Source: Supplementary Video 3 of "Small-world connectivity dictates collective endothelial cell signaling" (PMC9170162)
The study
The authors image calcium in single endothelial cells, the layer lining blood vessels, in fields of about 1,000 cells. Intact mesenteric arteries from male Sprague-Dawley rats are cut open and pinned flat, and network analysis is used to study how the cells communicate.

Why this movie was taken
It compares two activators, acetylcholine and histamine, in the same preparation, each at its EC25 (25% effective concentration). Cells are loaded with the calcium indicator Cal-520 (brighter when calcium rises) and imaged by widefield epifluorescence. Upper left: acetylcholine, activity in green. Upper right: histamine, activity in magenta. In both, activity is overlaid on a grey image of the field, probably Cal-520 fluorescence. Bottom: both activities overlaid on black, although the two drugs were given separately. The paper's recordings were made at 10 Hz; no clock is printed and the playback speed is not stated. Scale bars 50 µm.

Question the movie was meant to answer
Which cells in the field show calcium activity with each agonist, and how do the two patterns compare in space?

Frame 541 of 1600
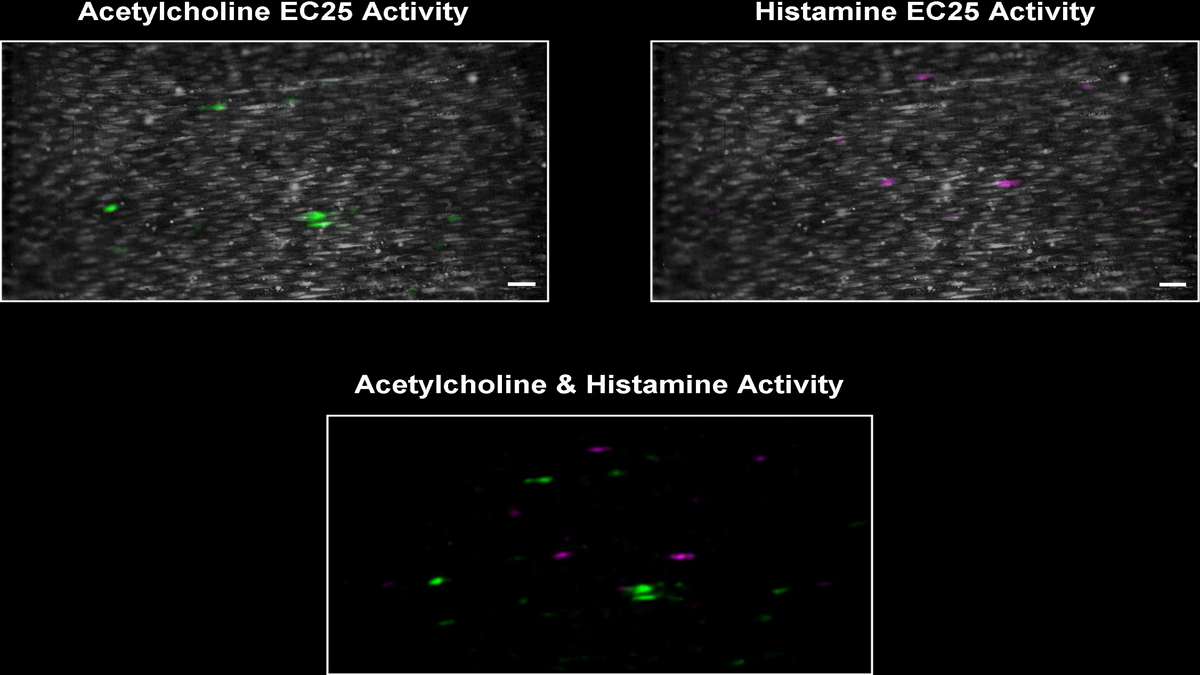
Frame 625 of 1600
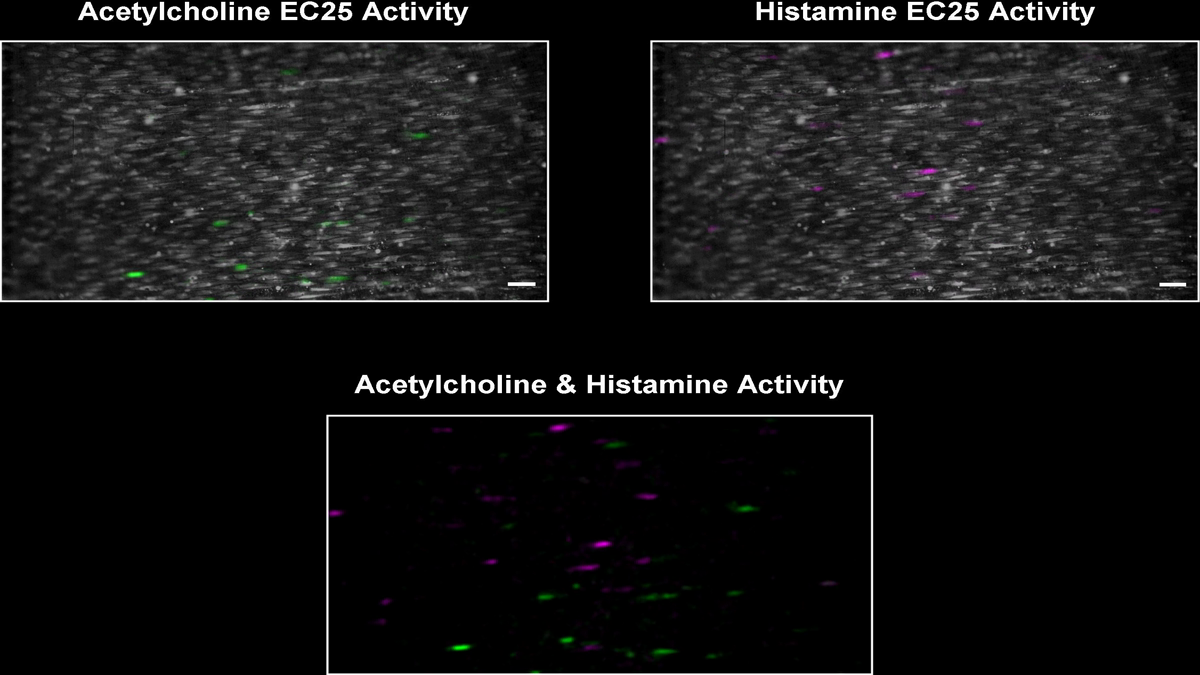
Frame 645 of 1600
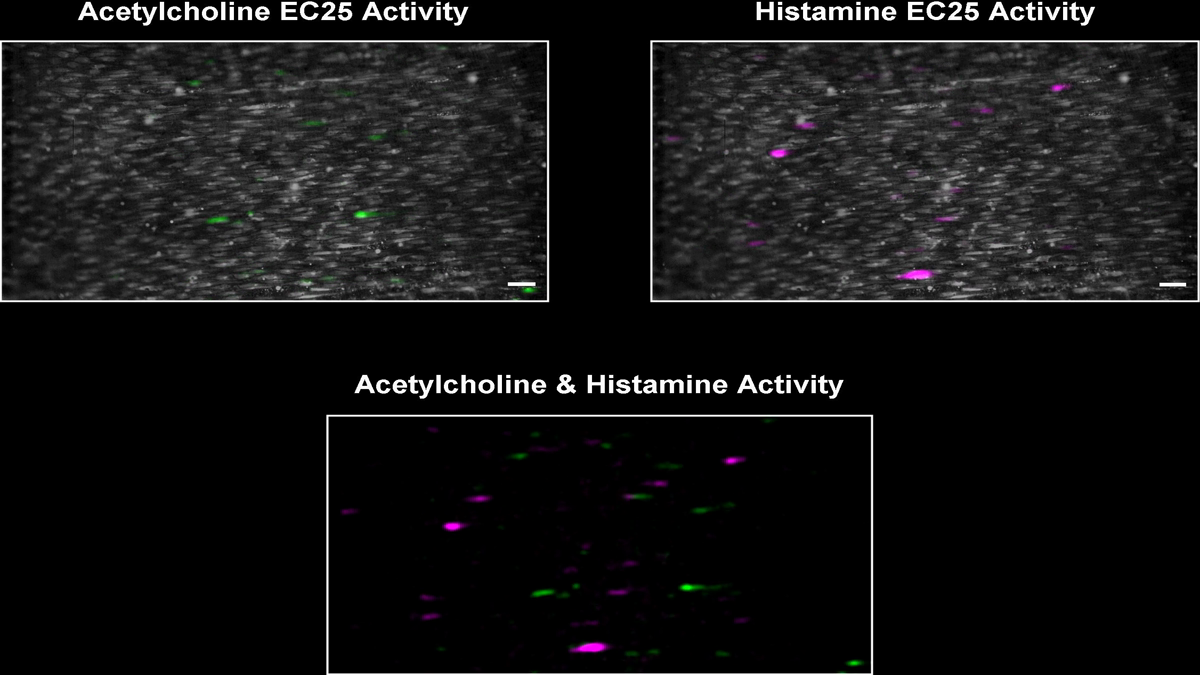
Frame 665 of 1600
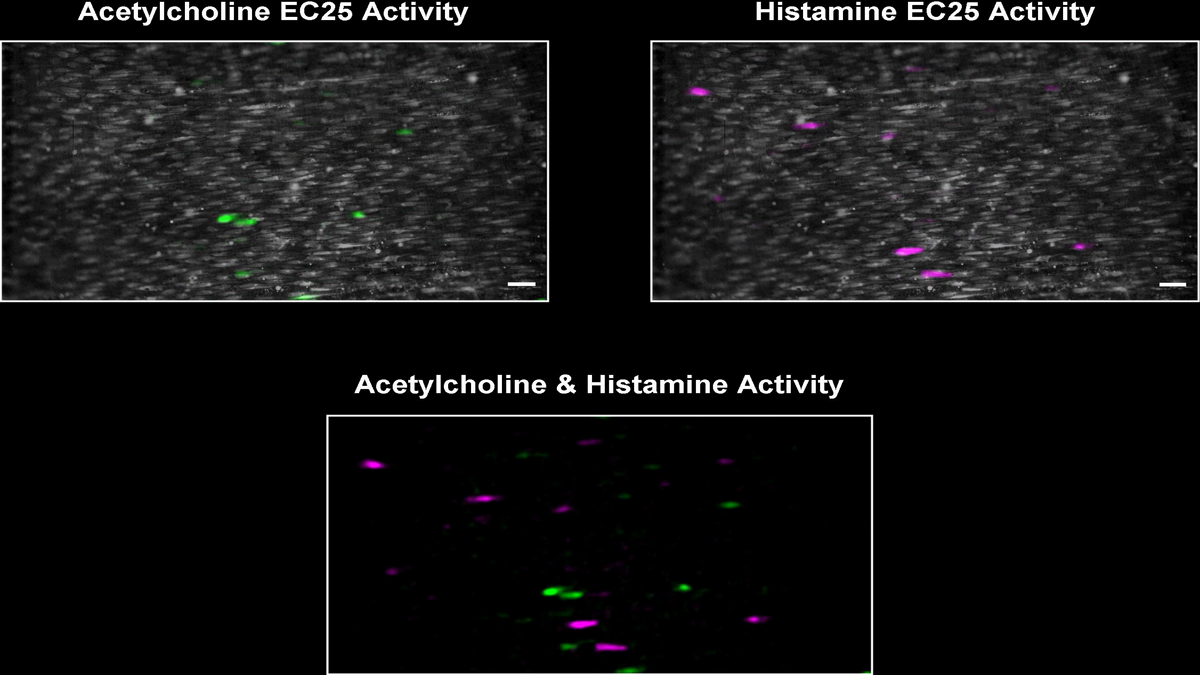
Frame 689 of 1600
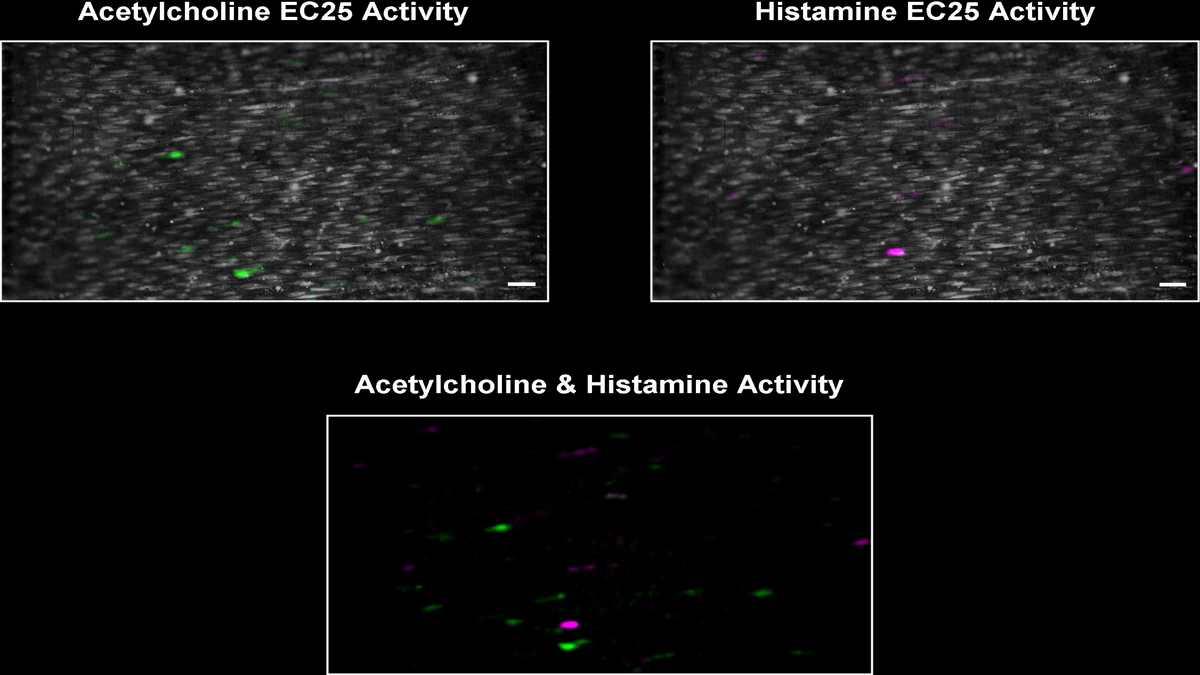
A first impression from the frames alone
A minority of cells is used by both drugs, more often than chance, including some of the strongest responders. Seen, from the counts in my notes: about 125 acetylcholine and 135 histamine sites, roughly a quarter shared, about twice chance, though responses at any one instant seldom overlap. Strong shared examples are the lower mid-field cell (acetylcholine near 590, histamine at 865) and the lower right site (811-837). Inference: drug-specific receptor abundance may sit on top of a separate trait, general excitability of the shared IP3 pathway. The excess could also come from uneven field visibility, because well-focused or well-loaded areas would show events from both drugs.

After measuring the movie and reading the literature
Two drugs' cells overlap about as chance predicts
In this one artery lining, about a quarter of the cells that answer one drug also answer the other, only slightly more than independent choice of cells would give, although the strongest responders are shared somewhat more often than chance.

Endothelial cells lining an artery answer weak doses of acetylcholine and histamine with brief calcium rises. The source paper says the drugs use largely separate cells. The first reader thought a minority is shared, about twice as often as chance, including strong responders. The tests that would settle the cause, same-drug repeats with single-cell traces in this field and IP3 uncaging of the same cells, cannot be run from these movies.

The sharing is real. Depending on threshold, 19-30% of each drug's cells also answered the other, and both named cells respond to both drugs at different times. Activity at the same moment is no commoner than in time-shifted data once the final composite frame is removed.

'Twice chance' is largely a consequence of the comparison. Random shifts of dots let sites fall between cells, so real coincidences look enriched. With cells as units and labels permuted within local tiles, 55-62 cells are shared where 40-56 are expected, 1.1-1.4 times chance; with the lowest cell count this is not significant. The paper's five-artery means give 33.9% against 29.2% and 28.8% against 23.8%, or 1.16 and 1.21 times independence (my arithmetic on means). Such numbers argue against exclusive populations.

One part survives. Among strong responders, 23-29 of 109 acetylcholine cells are shared where 12-18 are expected (p 0.003 or less), and the top 20 of each drug share four where under one is expected. That excess is only about ten cells in one artery. Shared cells did not have consistently larger acetylcholine responses. No pre-drug active cell was shared. Local permutation makes uneven focus an unlikely sole cause; per-cell dye or display gain remains open.

Whether this is 'general excitability' cannot be told. Most cells fire once, and early-late recurrence under one drug is only weakly above the between-drug value: higher in 23 of 24 overlapping settings, significant in 2. Refractoriness could lower that ceiling. Same-drug agreement across doses is present for histamine (14 of 31) but not acetylcholine (7 of 30) in other fields. SI Figure 10 shows repeat applications, called reproducible but unquantified; its traces also show strong acetylcholine cells among strong histamine responders.

The nearest later paper, on veins, reports 5% multisensitive cells and used top-20% sets, near the 4% independence predicts if the percentage refers to all cells (inference).

The value lies in the correction: overlap must be judged against cell-level independence and same-drug repeatability. I found no such chance comparison in the passages read, but the search was limited.

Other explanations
(1) Uneven visibility, dye loading or display gain explains the strong-responder excess. For: local sharpness correlates with amplitude, rho 0.29 ACh and 0.16 histamine (computed with the composite frame included). Against: the local-tile null leaves 1.65-1.9x, and base cell contrast does not predict amplitude (rho -0.03, -0.06; a check, same caveat). Per-cell gain within a tile is not excluded. About 30% as main cause.
(2) General IP3-pathway excitability apart from receptors. For: strong-responder sharing and correlated amplitudes. Against: untested; co-expressed receptors would look identical; ACh amplitude of shared cells is not consistently higher. About 25%.
(3) Strictly separate, drug-exclusive populations. Against: exclusion should put overlap below chance; it is at or above chance here and in the paper's averages. Under 5%. A weaker form, reproducible but independently placed sensitive cells, is compatible with all data: SI Fig. 10 maps look repeatable, and same-drug overlap tends to exceed cross-drug.
(4) Spontaneously active cells shared by both runs. Against: before frame 250, 5-7 cells in the ACh run and 8-10 in the histamine run were active, 0 shared. Under 5%.
(5) Crosstalk or composite frame. Excluded by separate panels and dropping frame 1600. Under 3%.
(6) Neighbour mistaken for same cell. Partly: 15 nearby pairs lie at intermediate distance against 39 close ones, adding uncertainty to the all-responder figure.

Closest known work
Nearest: PMC9170162 (source, opened): same experiment, reports the overlap percentages and concludes separate populations. Left as new: the comparison with a cell-level chance null, and the excess confined mainly to strong responders (one movie).
PMC12621180 (opened in passages): same kind of analysis in mesenteric veins, ACh vs bradykinin, top 20% per agonist, 'only a small (5%) subset' multisensitive, described as bridge cells. My inference: two independent 20% sets overlap in 4% of cells, so 5% is near chance if it refers to all cells and those sets; the passages seen do not make that comparison.
PMC6700393 (review, opened in passages): carbachol vs ATP at EC25, some cells answer both; receptor staining overlaps little.
PMC4836367 (opened in passages): graded ACh sensitivity and repeatable waves, single agonist.
PMC11011116 (abstract only): ACh sensitivity of HEK cells follows IP3 receptor isoform; a receptor-independent factor is plausible in principle.

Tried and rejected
Continuous site-shift nulls: rejected, cells sit on a lattice, which inflates the ratio. First split-half ceiling (OR 10-16): rejected, late window included composite frame 1600; corrected in checks. First top-K test (top 60 sharing 15): rejected, large blobs spill over several cells and the composite was included; redone one cell per site, giving 11-12. Apparent simultaneous overlap (2436 px-frames vs 443): the composite frame; 317 vs 340 after removal. Partial amplitude correlation after visibility covariates, rho 0.16: not used, same spill and composite problem. Spontaneous cells: 0 shared. Movie 1 ACh 3 vs 10 nM: no cell-level agreement; dose change makes it a poor ceiling. SI Fig. 10 pixels could only be viewed, not measured. The 40-call budget was used up, so no further tests were run.

